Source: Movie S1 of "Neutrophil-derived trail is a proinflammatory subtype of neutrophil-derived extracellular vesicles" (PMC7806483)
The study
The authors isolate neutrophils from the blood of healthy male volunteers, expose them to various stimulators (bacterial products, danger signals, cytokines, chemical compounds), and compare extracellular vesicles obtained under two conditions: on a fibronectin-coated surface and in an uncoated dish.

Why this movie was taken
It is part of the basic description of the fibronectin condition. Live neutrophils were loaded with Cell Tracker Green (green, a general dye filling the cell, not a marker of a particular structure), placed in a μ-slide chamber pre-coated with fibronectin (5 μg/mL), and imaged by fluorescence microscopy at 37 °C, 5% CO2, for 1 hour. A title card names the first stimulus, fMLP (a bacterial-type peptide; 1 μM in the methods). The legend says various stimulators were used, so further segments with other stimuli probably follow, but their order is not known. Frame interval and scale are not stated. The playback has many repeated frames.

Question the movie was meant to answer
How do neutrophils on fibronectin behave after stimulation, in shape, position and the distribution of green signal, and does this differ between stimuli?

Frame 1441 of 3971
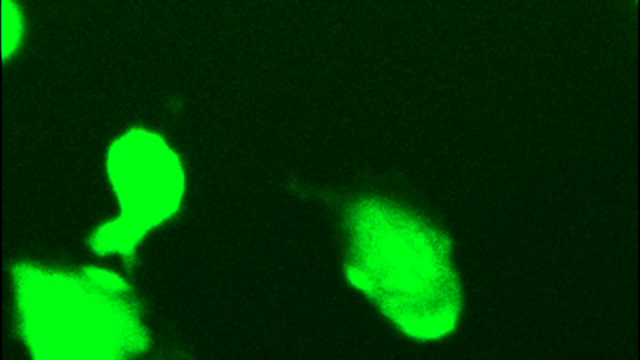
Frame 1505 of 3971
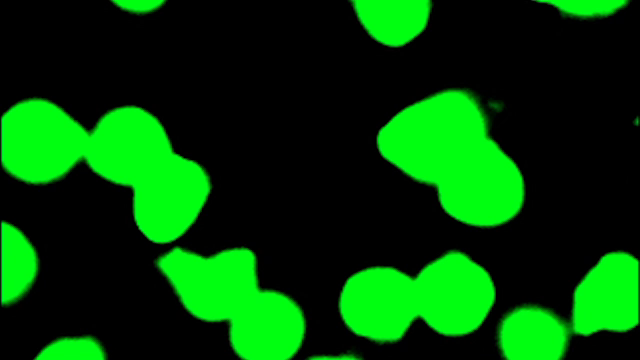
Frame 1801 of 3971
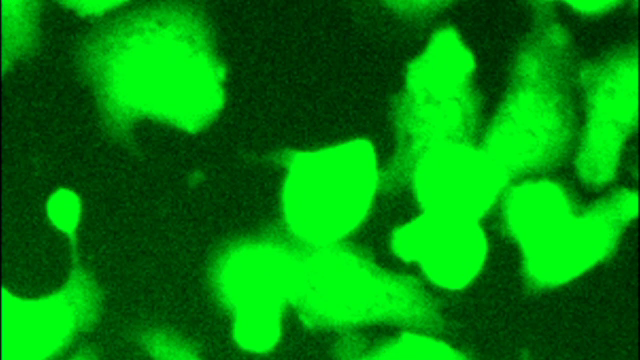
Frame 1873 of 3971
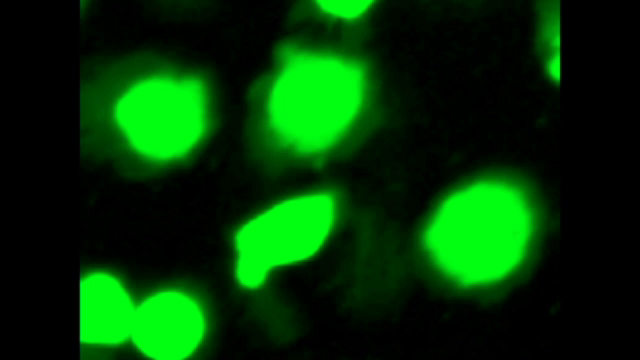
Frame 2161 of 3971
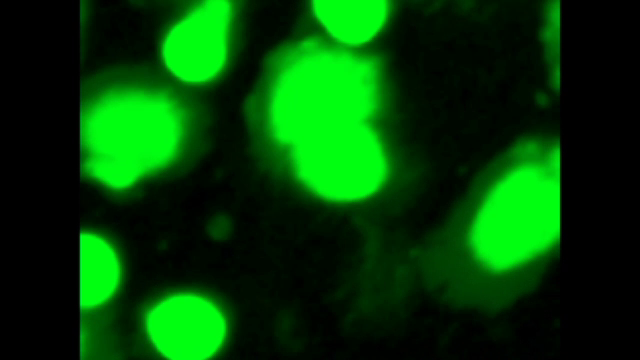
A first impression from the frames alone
A round dye-filled spot remains exactly where a tail tip had been, after the connection disappears. Seen: the tail reaches a faint far end around 1701. By 1801 the tail has shortened to a stub on the body, and an isolated round spot sits at essentially the old tip position with dark ground between. Known: integrin-held rear membrane can tear off during neutrophil crawling. Inference: this is one of the movie's best candidates for a discrete cytoplasm-containing remnant made on camera. Display gain rises over the same period, so the spot is easier to see, but gain would not empty the gap.

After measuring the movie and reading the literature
Crawling neutrophil's tail thins away, leaving a spot
In one HMGB1-treated neutrophil, a swelling roughly two micrometres wide part-way along the stretched tail stayed still while its visible link to the cell faded almost to background, leaving a dye-filled spot on the surface, much as the authors describe for neutrophil trails.

What cannot be shown comes first. The dye fills cytoplasm, so a thin membrane tube could still join spot and cell. The ground under the spot was covered by cell or tail in all 29 stored frames from 1506 to 1702, so an older deposit beneath cannot be ruled out. This is one event, in 1 of 11 segments.

Within those limits the observation largely holds. An HMGB1-treated neutrophil crawls into a cluster and draws out a long bent tail. A swelling near (197,177) becomes the spot without a break. In all 15 stored frames from 1702 to 1800 its centre stays within about 3 px while the stub retreats. In the 1758-1800 mean it is 46 grey levels above its surroundings; 300 control discs reach at most 10. The bridge falls in steps: 76, 35, 12, 10, 6 and 3 grey levels, the last within the control 95th percentile of 3.7. The longer 1758-1800 mean keeps a marginal 4.0 against 2.8, which counts against complete loss.

Two details differ from the first reader's account. The spot was not at the tip: a thin fibre continued about 49 px further to a smaller bead, and that also faded. And the brightening does not look like simple gain: dark ground rises from 0 to 44 while noise stays similar and the saturated area falls.

The best explanation is a piece of stretched rear held on the surface while the cell withdrew. That it came from the tail is well supported for this cell. That it is sealed off, held by integrins, or caused by HMGB1 is untested.

The fMLP segment has a comparable bead, but its trail is still faintly visible at the end. I saw no other clear case in sampled frames of the other nine segments, or in sampled frames of S2 on an uncoated dish.

The paper reports this process: elongated uropods detach and form trails, for all stimulators, with four examples in Figure 1A that do not include this cell. Figures S1, 3 and S3 add no images of it. Trailing-edge deposits and swellings on retraction fibres are also known. What is left is small: a part-way origin, slow fading, and a width of roughly 2 um, inferred from cell size, against isolated vesicles of about 200 nm. It is a good example of the paper's claim and of low interest as a discovery.

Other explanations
1) Still joined by a tube too thin for a cytoplasmic dye at the last frame: about 25%. For: slow fading; 4.0 against 2.8 in the longer mean. Against: 1779-1800 within control.
2) Particle or older deposit already on the ground, uncovered by the tail: about 10% (raised from 5%). For: site covered in 29 of 29 earlier stored frames, so it cannot be excluded; ring-like look in 1758. Against: first resolved as a swelling in line with the tail and its fibre, not as a separate disc.
3) Display or background artefact: under 3%. Spot 41 above background at 1702 and far outside control discs.
4) Migrasome rather than a torn uropod piece: about 15%, overlapping the main explanation. For: swelling on a fibre, micron scale. Against: no marker, and the tail near the body is thick. Not decidable here.
5) Tail lifted out of focus so that the gap only looks empty: about 5%. Against: stub shortens steadily (kymograph).

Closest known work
PMC7806483 (source, opened): same process and same movie. Left as new: only the mid-tail position and slow fading in one cell.
PMC6456621 (opened): mouse neutrophils elongate and deposit microparticles at the trailing edge; active LFA-1 there. In vivo, not fibronectin in vitro.
PMC9950420 (opened): migrasomes begin as local swellings of retraction fibres and grow to several microns. Same shape logic; other cells and a marker. It makes a mid-fibre swelling unsurprising.
PMC9630475 (opened): infected human neutrophils with uropod retraction defects and long trailing retraction fibres; no left-behind spot in the passages read.
PMC9323717 (review, opened): describes elongated structures shed by rolling neutrophils and cites the 2015 trail paper; originals not opened.
PMC10431918 (opened): elongated uropods without CD31. PMC7766779 (opened): no match for 'trail'.

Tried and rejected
Gain-only explanation: not supported. Spot at the far tip: rejected. Sudden snap: not supported. 'Site empty at 1506': my own earlier statement, withdrawn. fMLP bead size: fit had a large negative offset and is not used. Blob ranking put the spot first only at 1800, second at 1779, third at 1751 and fourth at 1716, because cell edges score high; the random-disc control was used. In the 1716-1751 mean one control reached 32.75, close to the spot's 35.6, so that window is weaker evidence than 1758-1800, and says nothing about the tip bead (8.3). Brightening after 1765 not interpreted.

